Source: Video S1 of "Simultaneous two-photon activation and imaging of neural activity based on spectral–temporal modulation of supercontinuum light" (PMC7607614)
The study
The authors build a microscope that uses one supercontinuum light source for both two-photon calcium imaging and two-photon optogenetic stimulation. They test it on acute 300 µm brain slices from Thy1-GCaMP6s mice whose hippocampus (dentate gyrus) was injected with a virus carrying the excitatory opsin C1V1-mCherry.

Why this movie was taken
It illustrates the image processing step. The same calcium recording is shown twice, side by side: left, before denoising; right, after denoising with the Noise2Void algorithm. The grey level is taken to be GCaMP6s fluorescence (brighter when calcium rises); mCherry is not shown separately. The paper gives a field of view of 300 × 300 µm and, for the stimulation experiments, 13.12 frames per second; whether both apply to this file is not stated. No clock or scale bar is visible in the sample frames. Whether any light stimulus was given during this recording is not stated.

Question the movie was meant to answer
What structures and changes in calcium signal over time can be seen in the slice, and how do the raw and denoised versions compare?

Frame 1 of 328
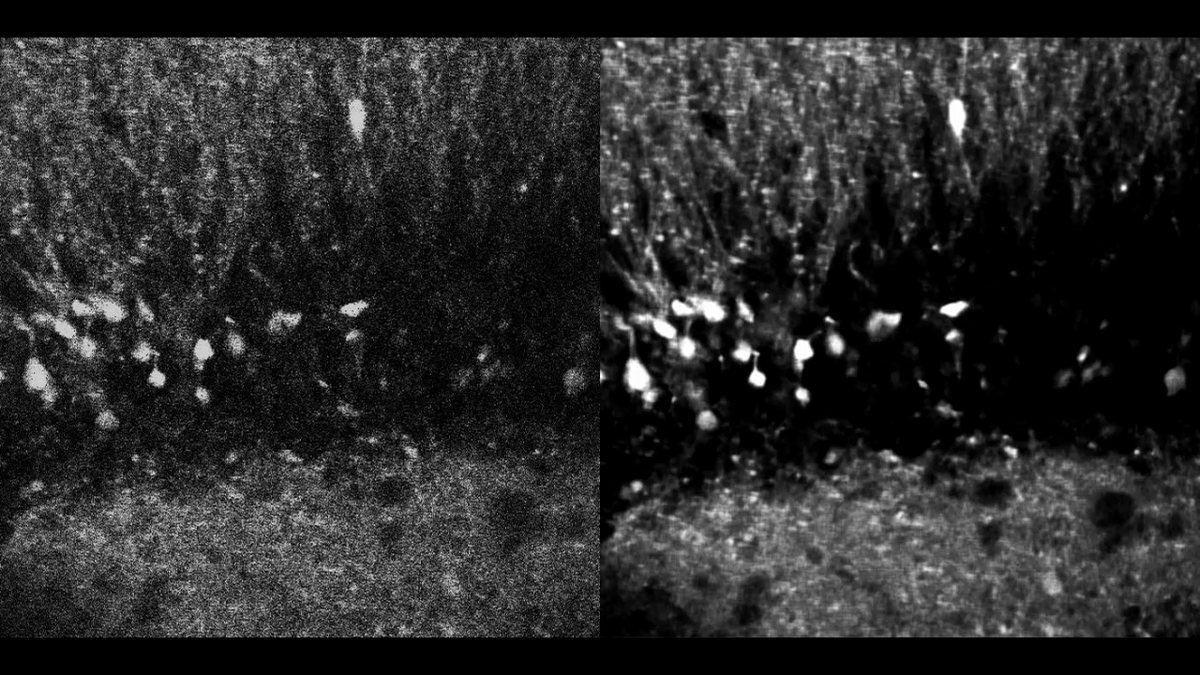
This is a slice through what is most likely the dentate gyrus, the hippocampal region that receives entorhinal input. Granule cells pack their bodies into a dense layer and send dendrites into the molecular layer, where entorhinal axons excite them; their mossy fibre axons leave through the hilus toward CA3. When such a neuron fires, calcium enters through voltage-gated channels, binds GCaMP6s and brightens it within a few hundred milliseconds, with decay over a second or more. The recording can therefore report activity, spontaneous or, if C1V1 was driven here, light-evoked.

Scattered bright somata occupy a dark band, probably the granule cell layer, where most packed cells express little reporter or rest at low calcium. Fine dendrites fan away from them into the striated molecular layer, which also holds one bright spindle-shaped cell. On the other side, the presumed hilus is a felt of labelled processes, probably including mossy fibres, with dark gaps where unlabelled somata or vessels may lie.

One frame cannot separate active neurons from strong expressers, or from injured, calcium-loaded cells near the cut surface. The same somata appear in the raw image; denoising mainly clarifies thin dendrites and dim cells, although its blacker background need not mean absent reporter.

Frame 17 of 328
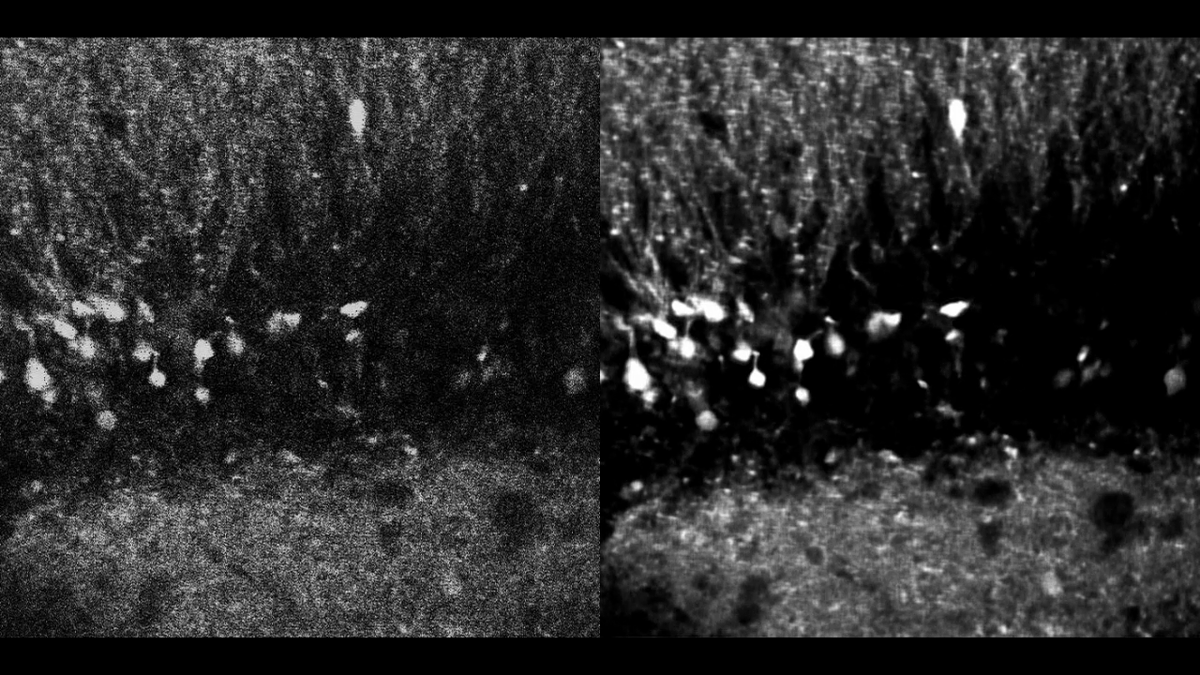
Most labelled granule-layer neurons hold a steady calcium level over this interval, and neither the dendrites nor the hilar felt brightens as a group. The exception is subtle: within the dense cluster, a small body wedged between two bright somata gains about 10% over these frames, in both raw and denoised images. It climbs too slowly for a single burst, which GCaMP6s would report as a quick rise; slowly accumulating calcium or a slight change of focus would fit better.

If the paper's frame rate applies, this is about 1.2 s, long enough to catch the rise of a GCaMP6s response to a burst. The general quiet would fit granule cells, which in other work are very reluctant to fire because of their intrinsic properties and strong local inhibition (PMC5316990). The steady bright somata are therefore more likely strong expressers or cells with chronically raised calcium than cells caught mid-transient. Single spikes could still be missed, and near-saturated cells could hide further rises.

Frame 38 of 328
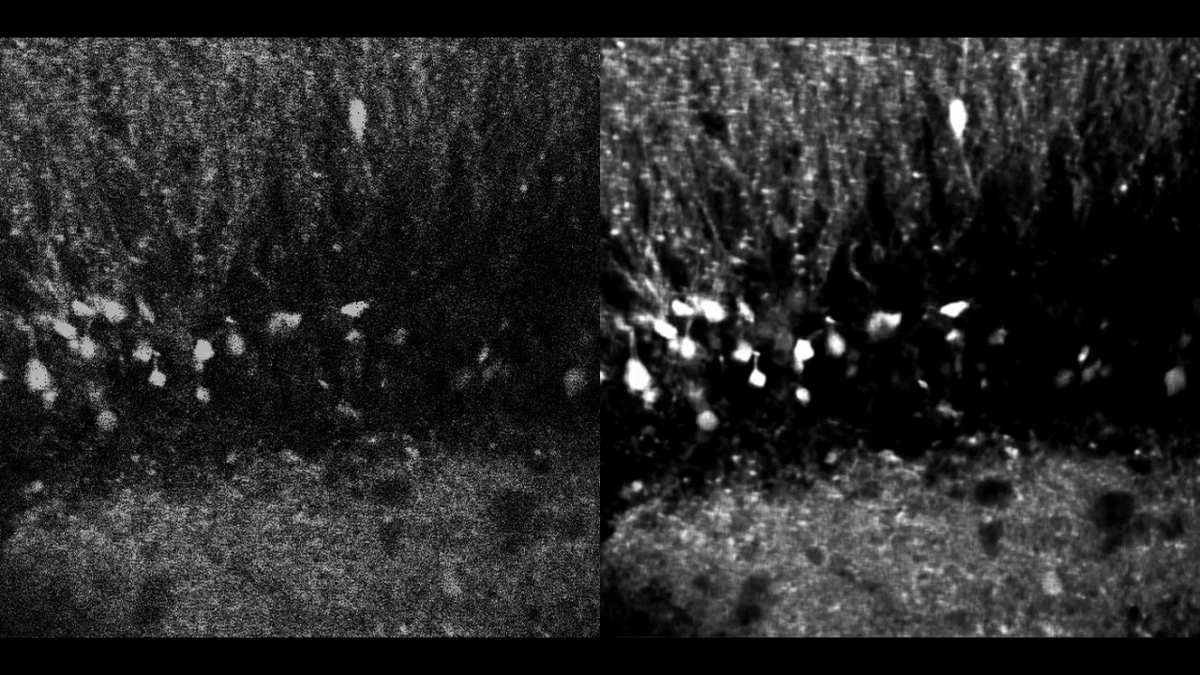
One granule-layer neuron begins a calcium rise late in this interval. A small soma, just hilar and to the side of the bright elongated cell at the isolated end of the labelled cluster, is only a faint smudge at the start. From about frame 31 it climbs, and by frame 38 its raw signal has doubled and is still rising, so at the paper's frame rate the rise has taken over half a second. Repeated spikes opening calcium channels would load GCaMP6s in this progressive way. It rises in both versions, so denoising did not invent it.

The somata right beside it stay level, but it is not alone: a dendrite in the sheaf above the dense cluster brightens over the same frames, by about 40% since frame 17, and the small body inside the cluster keeps climbing. That could be coincident input to separate cells. The tissue also shifts sideways by a fraction of a micrometre as the rise begins, so a focus change is an alternative, though the unchanged neighbours argue against it. Whether the trigger was spontaneous or light cannot be told. The raw image dims everywhere together at the end, which points to illumination or display scaling rather than calcium.

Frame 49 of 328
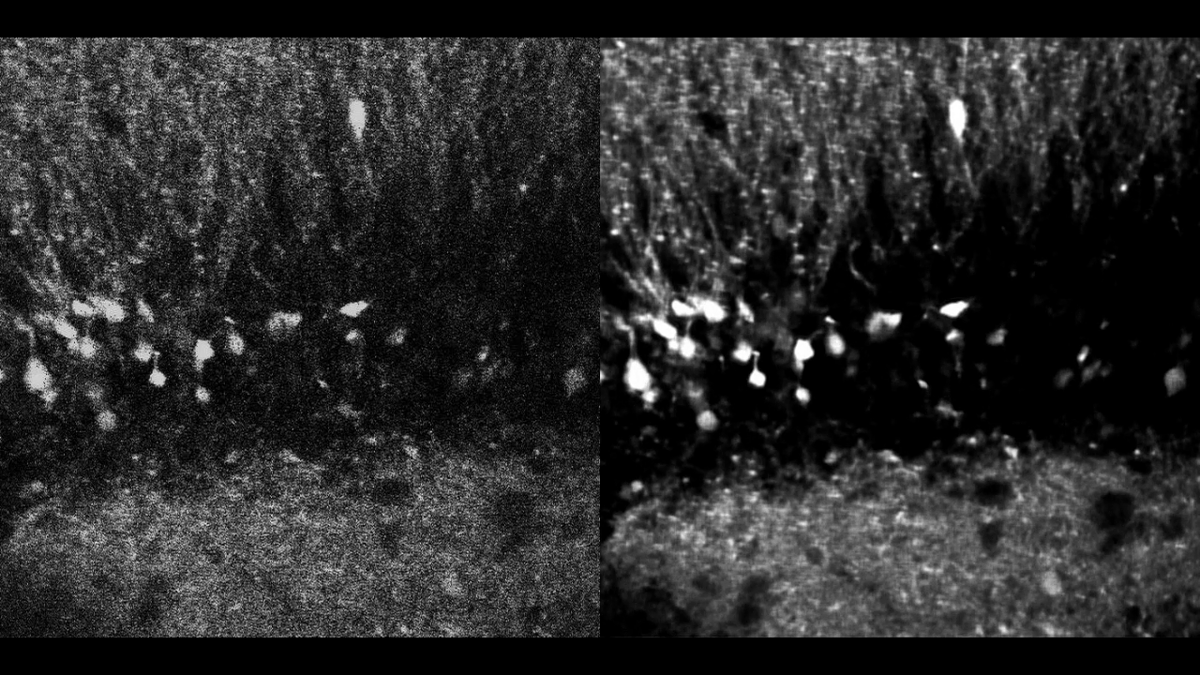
The neuron that began to brighten near the elongated cell goes on loading calcium and reaches its maximum at about frame 49. Its soma gains roughly another 40% in the raw image and now stands nearly three times above its starting signal. At the paper's frame rate the whole rise has taken about 1.4 s, slow for one burst but reasonable for repeated spiking.

Its dendrites have filled with it: in raw frames averaged together, two faint branches leading from this soma toward the molecular layer brighten with it, by about half. Spikes travelling back into dendrites would raise calcium there too, so this supports a response of the whole cell. The denoised version leaves these branches almost black, so here denoising loses real signal.

The two bright somata beside it stay level, which argues against a focus change. In the dense cluster, the dendrite that rose earlier holds its higher level, and an edge of the small wedged body starts to brighten. The hilar felt shows no shared rise. The raw image varies in brightness as a whole while the bright denoised cells barely change, which supports a cause other than calcium.

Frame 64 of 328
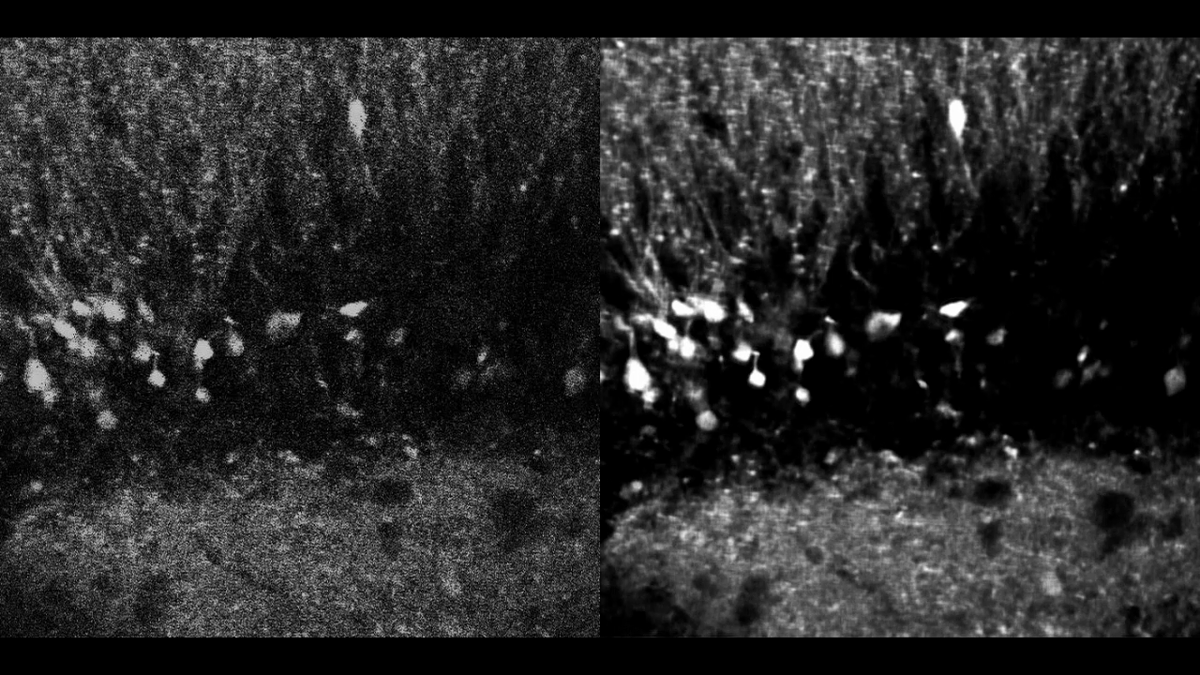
A second cell becomes active. In the dense cluster, a dim oval structure, probably a granule-cell soma, on the hilar side of a pair of bright somata brightens abruptly from about frame 49 and peaks near frame 60 at more than one and a half times its starting signal, in both raw and denoised images. At the paper's frame rate it rises in under a second, as GCaMP6s does during a burst of spikes, and by frame 64 it has slipped only slightly. A neighbouring edge of the small wedged body, a few cell widths away, brightens over the same frames, which could reflect shared input or a process of the same cell.

The neuron beside the elongated cell holds a plateau: its signal shows no measurable fall over this 1.1 s, although the overall dimming of the raw image makes it look weaker. In other work GCaMP6s in Thy1 mice loses half its signal within roughly 0.4 to 0.7 s of a response (PMC4177405), so the plateau suggests continued calcium entry or poor clearance. The two active cells started about 1.4 s apart, with no wave visible between them.

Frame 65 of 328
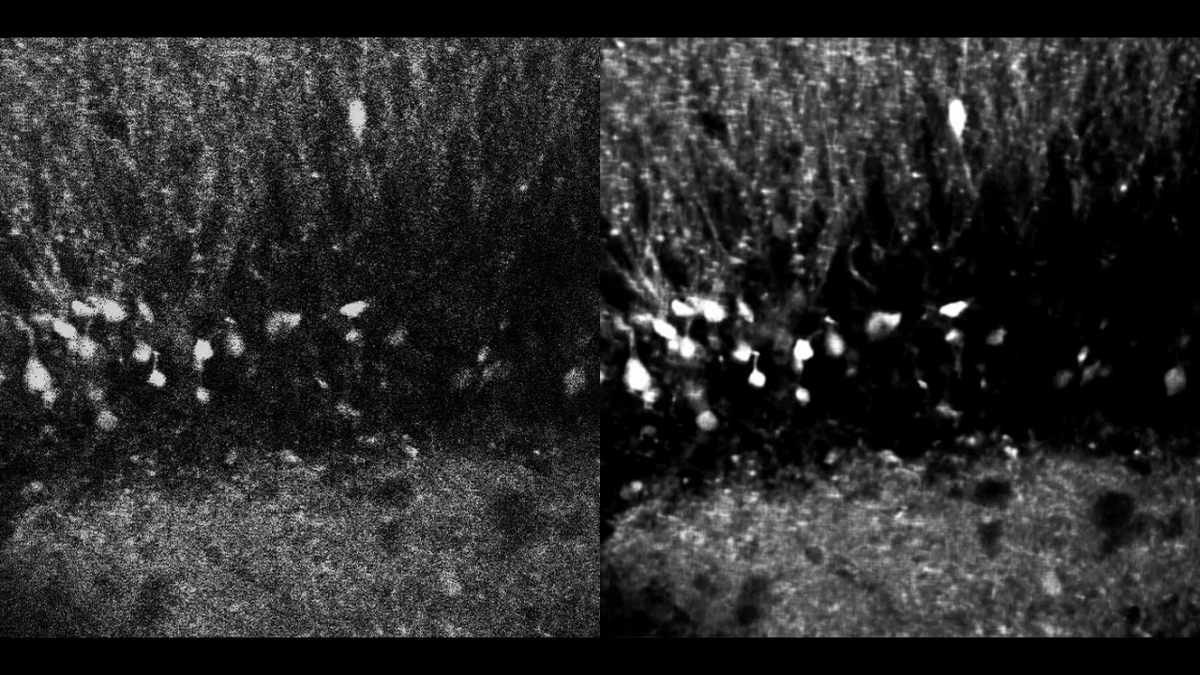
The neurons show no calcium change that can be separated from noise across this single frame. At the paper's frame rate it spans about 76 ms, short compared with GCaMP6s kinetics, so active cells should look almost the same. That holds for both: the small soma beside the bright elongated cell stays on its plateau, and the dim oval cell in the dense cluster is still well above its starting level after its recent rise.

The raw image brightens across somata, dendrites and hilar felt together, while the denoised cells stay level. Calcium would be unlikely to rise at once in every compartment, including the chronically bright cells, so this again points to illumination or display scaling.

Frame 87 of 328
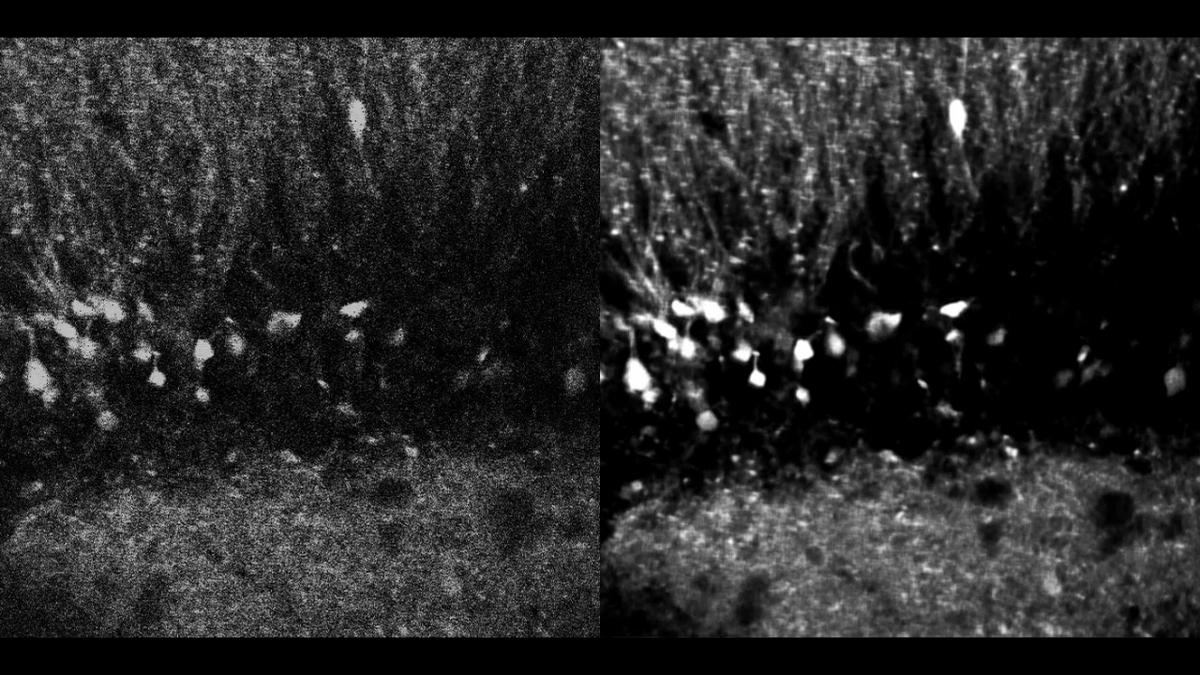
The dim oval cell in the dense cluster fires a second time. After a small dip near frame 66 it brightens again, peaks near frame 75 at about twice its starting signal, and by frame 87 has lost roughly a third of that rise. The second peak stands on the remains of the first, as expected when a new burst of spikes adds calcium before GCaMP6s has released the previous load. It shows in both versions and clearly turns downward, so this cell can clear its calcium.

The neuron beside the bright elongated cell behaves differently. It holds a nearly flat plateau across the 1.7 s this interval lasts at the paper's frame rate, more than 4 s after it began to brighten. Continued spiking could be topping up its calcium, or the cell may clear it slowly; a soma drifting into focus is a weaker alternative, since its neighbours keep their shape and brightness. The chronically bright somata remain level, and no wave of calcium crosses the dendrites or hilar felt. Two cells with such different time courses suggest separate local activity rather than a network event.

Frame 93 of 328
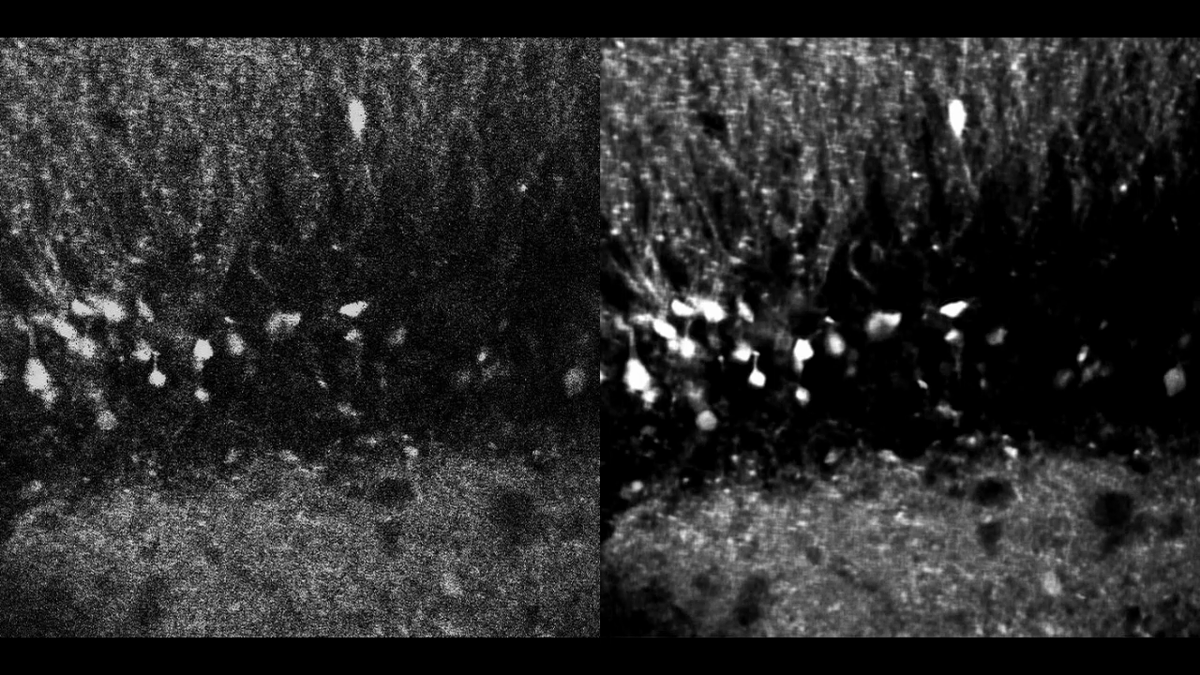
The dim oval cell in the dense cluster continues to clear its calcium after its second burst: its signal slips a little further in both versions over this half second at the paper's frame rate, but is still above where it began. Pumps and exchangers probably remove the calcium while GCaMP6s lets go of it slowly, and a few trailing spikes could be slowing the return.

The small soma beside the bright elongated cell shows no step up or down, so its raised signal has now lasted somewhat over 4 s. The contrast is useful: two cells imaged with the same indicator differ, so the plateau cannot be put down to slow GCaMP6s alone. Low-rate spiking or slow calcium clearance in that cell would fit, and this interval does not separate them.

The chronically bright somata, molecular layer dendrites and hilar felt show no shared rise. The raw image flickers as a whole from frame to frame while the denoised cells stay level, again unlike calcium, which would change cell by cell.

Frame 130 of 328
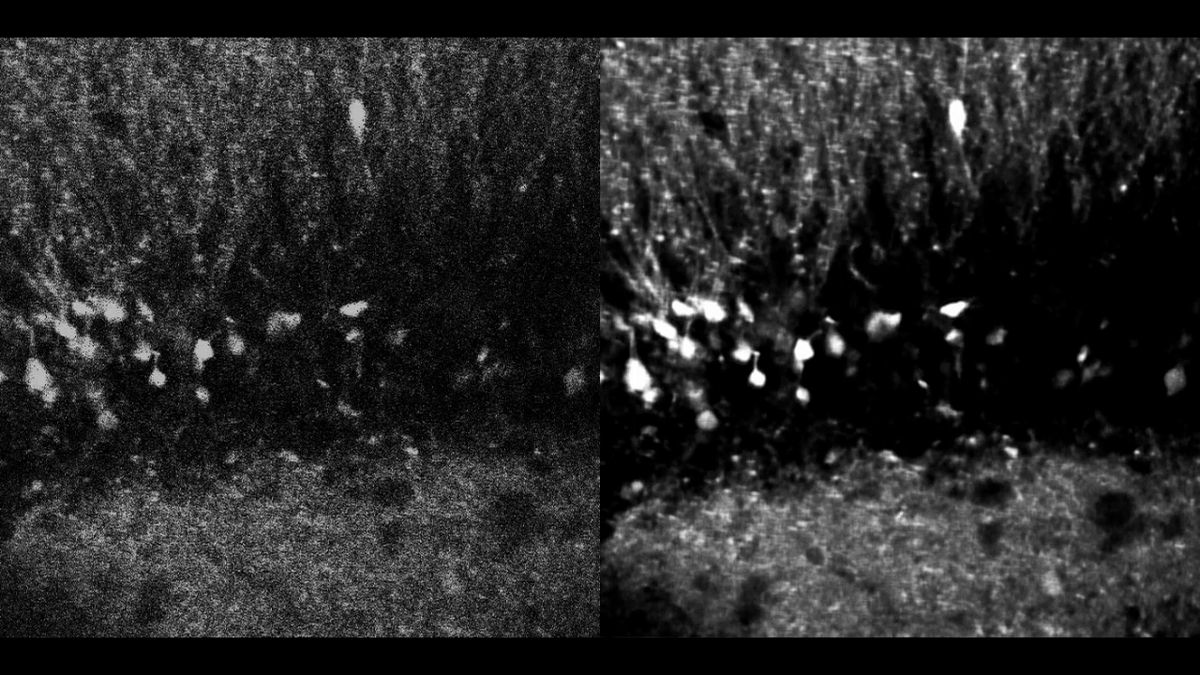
The dim oval cell in the dense cluster completes its recovery. Its signal returns close to its starting level early in this interval, by about frame 105, so its two-peaked transient lasted a little over 4 s at the paper's frame rate. That is what a neuron with working calcium pumps should do after two bursts, and it shows that a response and its recovery can be followed in both versions.

The small soma beside the bright elongated cell does not recover with it: it stays on its plateau, now roughly 7 s after its onset and only slightly below its maximum. Continued low-rate spiking or poor calcium clearance could sustain it, and a slight focus shift cannot be fully excluded.

At the very end a dim patch beside the largest bright soma, at the outer edge of the dense cluster, starts to lift, though only just above noise. Dendrites and hilar felt show no coordinated rise. The raw image dims as a whole, but the denoised somata hold level, so this is not evidence of falling calcium. The brightest raw somata look flat and clipped, so further rises in them could be hidden.

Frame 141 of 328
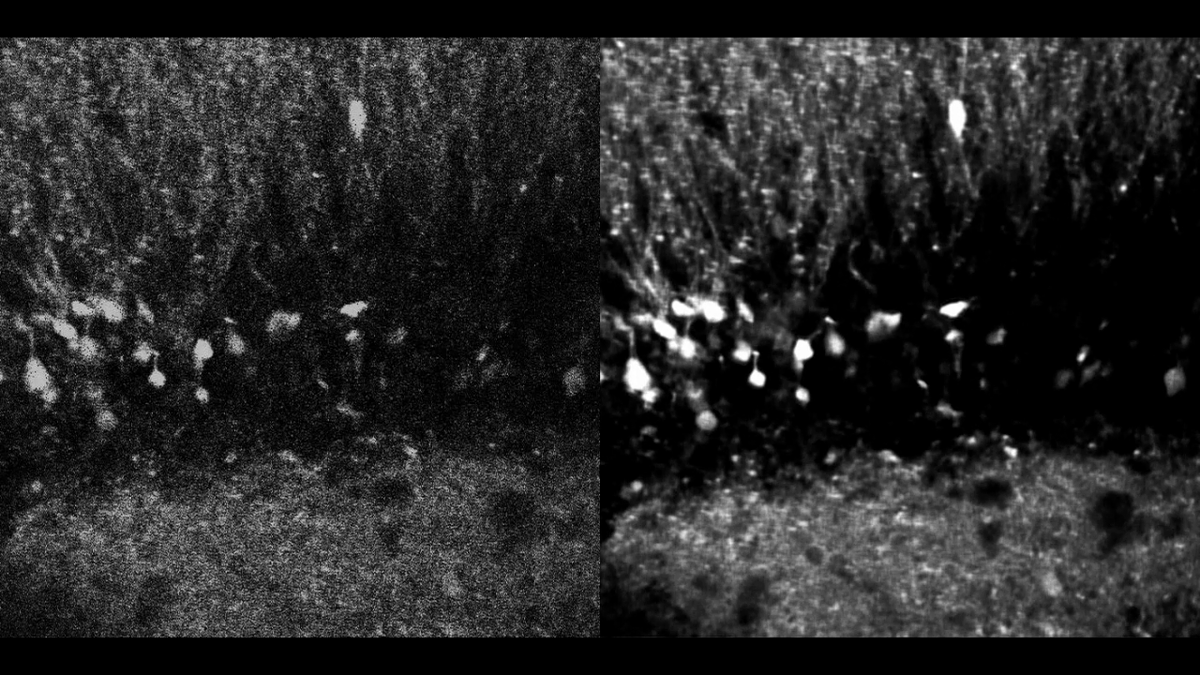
A dim patch the size of a soma, beside the largest bright cell at the outer edge of the dense cluster, gradually brightens. It rises by about a fifth in the raw image and from almost black in the denoised one over this 0.8 s at the paper's frame rate. Such a slow climb is unlike the quick onset of a burst. Calcium building up in a stressed or steadily firing cell could cause it, or the cell may be moving slowly into the focal plane.

The small soma beside the bright elongated cell holds its raised signal, now for about 8 s, and the dim oval cell that fired earlier stays near its starting level. The thin curved process at the inner molecular layer and the short process on the hilar side of the elongated cell vary only within the noise, so they give no sign of dendritic or axonal activity. No wave crosses the dendrites or hilar felt.

